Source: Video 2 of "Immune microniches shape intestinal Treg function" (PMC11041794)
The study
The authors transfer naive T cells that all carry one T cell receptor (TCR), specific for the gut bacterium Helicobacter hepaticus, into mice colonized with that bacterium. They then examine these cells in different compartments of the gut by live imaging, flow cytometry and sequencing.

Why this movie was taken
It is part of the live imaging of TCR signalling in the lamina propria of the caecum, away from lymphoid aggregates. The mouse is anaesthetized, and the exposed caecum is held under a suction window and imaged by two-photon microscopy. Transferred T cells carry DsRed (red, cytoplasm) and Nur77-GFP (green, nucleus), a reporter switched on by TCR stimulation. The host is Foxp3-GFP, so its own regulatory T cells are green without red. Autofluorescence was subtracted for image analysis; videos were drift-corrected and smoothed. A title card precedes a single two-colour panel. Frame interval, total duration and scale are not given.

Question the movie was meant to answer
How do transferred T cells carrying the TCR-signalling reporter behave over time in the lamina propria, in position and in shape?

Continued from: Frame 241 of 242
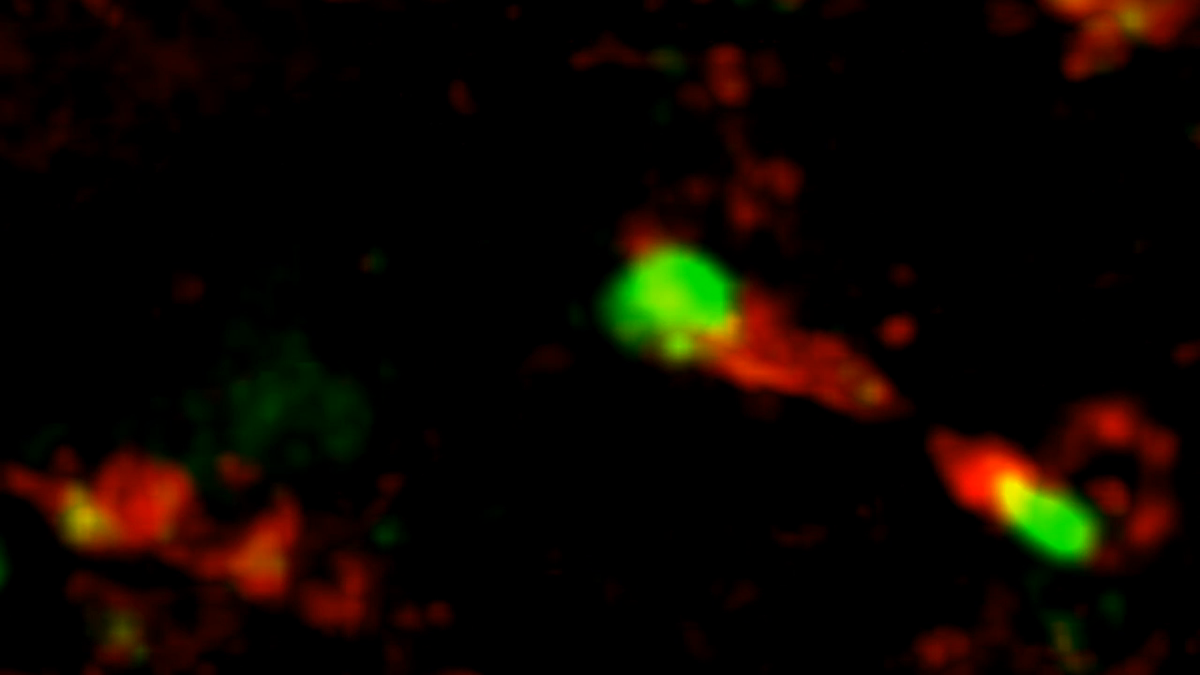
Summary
The transferred T cell seen here moves through the lamina propria, probably by actin-driven protrusion and rear contraction. Nuclear Nur77-GFP points to earlier TCR stimulation, can outlast it, and has some background in peripheral T cells generally (PMC7653457). Tissue appears at frame 121, and 41 successive images are each held for three frames.

One DsRed cell starts near a smaller probable host Treg, with GFP inside its body. It probes almost in place (121–130), then retracts the process near that Treg and probably passes its nucleus through a narrow neck (139–145). It then nearly stops (145–166), turns and runs (166–193), compacts and slows while splitting into two lobes (193–205), and runs again as one lobe becomes the front and the other the tail (205–232). It then disappears (235–241), probably by leaving the imaged depth. Its steps add up: by 214 its main body lies roughly four larger-Treg widths from its start, and by 232 nearly five. The two probable Tregs reshape but remain nearly in place.

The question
The movie answers partly. This one reporter-positive cell is neither fixed nor stably rounded. Its position changes by stop-and-go movement: about 0.03 of the larger Treg's width per image in the pause (145–166), against about 0.2–0.25 in the runs. Its shape changes continually among rod, wedge, crescent, Y and dumbbell (130–214), with only brief compaction (193). GFP stays largely associated with DsRed despite dimming (121–232), so a history of signalling is compatible with crawling and reshaping. The companion Video 3 also has 41 images, one about every 30 seconds. If this movie shares that interval and its Tregs are 8–10 micrometres wide, the cell's net displacement is roughly 2–3 micrometres per minute, well below the more than 10 reported for T cells in lymph nodes (PMC4865483). Whether signalling was ongoing, and whether this behaviour is typical, cannot be shown: there is one transferred cell, no labelled antigen-presenting cell and no reporter-negative comparison.

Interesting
1. The T cell's GFP-marked nucleus probably follows cytoplasm through narrow necks (139–145, 199–214). Tissue pores may limit its route. Confidence is moderate, because tilt in depth could mimic necks: DsRed and GFP fall and recover together at 145–169 and 187–193. Fast z-stacks with a nuclear label and collagen imaging would test this, as would myosin II inhibition.

2. Both probable Tregs stay put while reshaping, beside persistent DsRed-channel material. Most Foxp3-GFP cells in Video 3 also stay in place for 20 minutes while a few travel, so residence may be common here. Phagocytes could hold them, but the material gives little support: it brightens several-fold through the movie in three separate regions, as expected from a depth or subtraction change rather than gathering at Tregs. Confidence is high for residence, low for the cause. Spectral imaging with a macrophage or dendritic-cell reporter, then MHC class II blockade, would test retention.

3. The reporter-positive cell travels past neighbours that stay, yet pauses on the way (145–166) without rounding up. It may carry reporter from an earlier encounter, or signal through brief contacts with unlabelled cells during pauses. In Video 3, which carries an Il10-GFP reporter instead, one transferred cell stays within a few micrometres for 20 minutes while others travel, so transferred cells can also arrest. Confidence is high for the displacement, low for the cause. A calcium reporter with labelled antigen-presenting cells, tracked in many cells with and without MHC class II blockade, would separate these.

